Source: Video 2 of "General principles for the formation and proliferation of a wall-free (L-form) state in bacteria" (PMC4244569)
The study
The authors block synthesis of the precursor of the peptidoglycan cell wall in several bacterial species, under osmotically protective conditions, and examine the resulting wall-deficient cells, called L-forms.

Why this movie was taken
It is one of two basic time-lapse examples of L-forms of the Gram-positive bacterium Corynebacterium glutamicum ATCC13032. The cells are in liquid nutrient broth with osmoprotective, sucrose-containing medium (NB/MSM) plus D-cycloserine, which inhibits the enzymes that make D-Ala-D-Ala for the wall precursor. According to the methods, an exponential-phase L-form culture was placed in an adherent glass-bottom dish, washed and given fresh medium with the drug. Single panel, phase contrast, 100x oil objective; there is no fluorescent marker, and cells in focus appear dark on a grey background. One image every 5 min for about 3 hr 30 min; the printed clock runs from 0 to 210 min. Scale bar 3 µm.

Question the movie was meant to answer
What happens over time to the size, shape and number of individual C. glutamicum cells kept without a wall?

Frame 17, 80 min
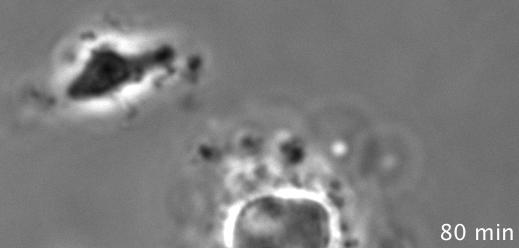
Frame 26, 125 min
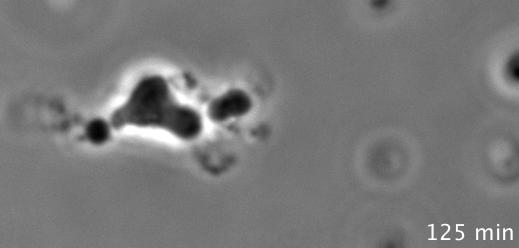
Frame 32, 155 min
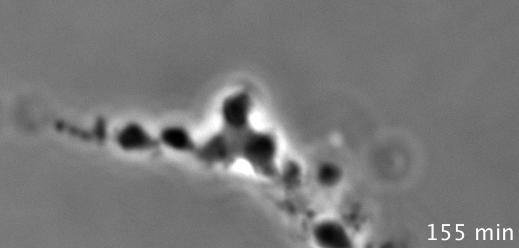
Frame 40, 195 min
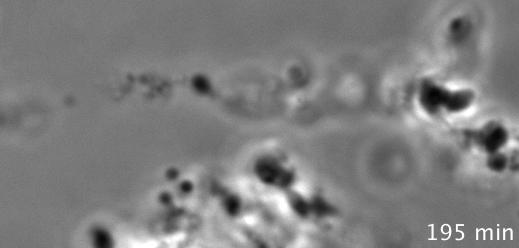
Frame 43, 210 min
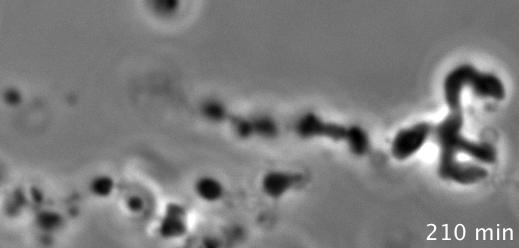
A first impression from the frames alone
The lineage behaves like a tethered cell drawn away from one fixed side, so pulling may help make and align the chain. Seen: for about 70 min the parent only jitters within roughly 2-3 µm. It then moves mostly in one direction, by my rough estimate about 19 µm between 140 and 210 min. The granule string at the far end of its row shifts only about a third as far, and defocused objects nearby hold their places, so stage drift does not explain the movement. The distance from outermost body to parent grows from about 4 µm at 125 min to about 15-17 µm at 190-210 min, while the row becomes nearly straight. Bodies near the opposite arm stay clumped or drift away. Established: pulling on a soft membrane can draw out tubes. Inference: a surface anchor plus fluid drag or convection may stretch excess membrane into a straight, pearled row. Excess membrane alone would not predict this one-sided alignment. Growth of the row could instead push the parent away, and the anchor itself is not resolved.

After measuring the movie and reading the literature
Wall-less bacterium and its chain seem leashed
In one movie, a wall-less bacterium that seems leashed to one spot on the glass moves steadily away from it while the row of daughter bodies between them gains bodies and straightens, but whether a pull helps to make or align the row was not tested.

Two things must come first. Fluid flow was not measured, and frames 5 min apart cannot measure it, so the cause of the movement is untested. And a check of my own preferred account went against it: between 115 and 210 min the distance from anchor to parent doubles in 49 min, but the projected area of the parent and row only in 82-107 min. Growth at constant shape does not explain the withdrawal.

The movement itself is real, in one lineage. An isolated wall-less C. glutamicum cell wobbles within a few micrometres for 70 min, then moves rightward until it is almost 29 um from a faint out-of-focus ring. That ring and a second object across the field stay put, so this is not stage drift. Granules reach the ring in early frames and a faint strand leaves it at 150 min. The lineage stays in a narrow fan about the ring while loose cells come and go. A tether is the best reading, but the late thread is not resolved: a clear on-axis dip in 4 of 10 frames, with dots or bodies possibly contributing.

The reader's distances hold: 18 um of withdrawal after 140 min, granules 0.30 as far, the row from about 5 to 16 um. One detail is wrong: the large far-side body keeps 1.30-1.56 times the parent's distance in 10 of 10 frames read.

Simple stretching of a fixed row is unlikely. Bodies go from one to five, and row area from 4.4 to 12.5 um2 between 150 and 200 min without thinning. Three elongated bodies at 180 min are followed by five at 190 min, suggesting splitting, but the frame between is defocused. Between 170 and 180 min the parent loses about as much area as the row gains, so the parent itself feeds the row. Whether a pull draws that material out, or the cell extends it unaided, cannot be decided. The straightness and the empty gap beside the ring favour some tension. The estimated 6-40 fN is a lower bound only.

In Video 5, 1 of 5 other movies, a similar ring stays within about 4 pixels in well-matched frames, at the point of a V of two bead rows, one straight with three beads. In Video 6 a string straightens and swings. None of the five repeats the withdrawal.

The source paper's passages and figures opened do not discuss tethering. Pearled L-form strands stretched by flow are known in Listeria (PMC5123018). What is left as new is one growing, apparently anchored chain in another species. Growth at stopped, low and reversed flow would decide.

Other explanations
1) PULL DRAWS NEW ROW OUT OF THE PARENT (reader's 'may help make'), 35%. For: distance outpaces area about twofold, parent arm passes into the row, empty gap opens. Against: no flow evidence; row bodies multiply without thinning; debris masses at lower left lie further left, not right, from 195 to 205 min (identity uncertain). Free isolated round cells show no streak (most x/y 0.92-1.05), but without the exposure time this sets no flow limit.
2) GROWTH AND BUDDING PUSH OR SPREAD THE LINE, no external force, 40%. For: total parent-plus-row area rises from 10.9 to 26.7 um2 from 115 to 210 min; a parent turning from blob to row lengthens faster than its area. Against: a compressed soft row lifted off glass should buckle, yet it stays straight.
3) NO TETHER, chance drift, 15%. For: the late thread is not resolved. In 10 frames tested the line dip is on-axis within 3 px and more than 2 sd of flank noise in 4 (33, 34, 39, 40), where bodies or dots may contribute; frames 35 and 37 are near-axis but under 2 sd; 36, 38, 42 and 43 are off-axis or weak. The same test does detect known necks. Against: confinement for 210 min while untethered cells change between frames.
4) STAGE DRIFT: excluded by two stationary rings.

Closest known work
NEAREST: PMC5123018 (opened, passages), Listeria L-forms. SAME: wall-less bacteria, pearled bodies on elastic membrane strands; a strand stretched by medium flow from 0.3 to 28 um and back to 2.2 um. DIFFERENT: flow was imposed and the strand retracted; here flow is unmeasured, lengthening takes about 100 min and bodies multiply. LEFT AS NEW: one growing C. glutamicum lineage withdrawing from an apparent glass anchor while its row straightens.
PMC10963365 (opened, passages), Gram-positive protoplasts: filaments become strings of beads under static conditions, then detach and fragment. SAME: bead strings without deliberate pulling. DIFFERENT: no anchor-directed withdrawal in the passages read.
PMC10032539 (opened, passages), Trypanosoma cruzi: cells dragged by flow held by ~40 nm membrane tubes with anchoring pads. DIFFERENT: eukaryote, imposed flow, no growing chain.
PMC4244569: source. PMC8692008 and PMC6906453: search abstracts only.

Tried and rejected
Matched doubling times of growth and withdrawal: seen with mixed windows and material (47 vs 48 min), rejected by the same-material test (82-107 vs 49 min); in the 115-150 min window the order reverses (area 50-59, distance 85 min, 6 frames, wide intervals), so the excess withdrawal is a feature of 150-210 min. Purely uniform stretch: granule/parent ratio is constant but outer-body/parent ratio falls from about 0.65 to 0.42. Continuous late thread: not convincingly resolved. Stage drift. Automatic parent tracking failed after about 155 min. Flow direction: not measurable. Videos 1, 3 and 4 show no comparable row in the frames sampled.

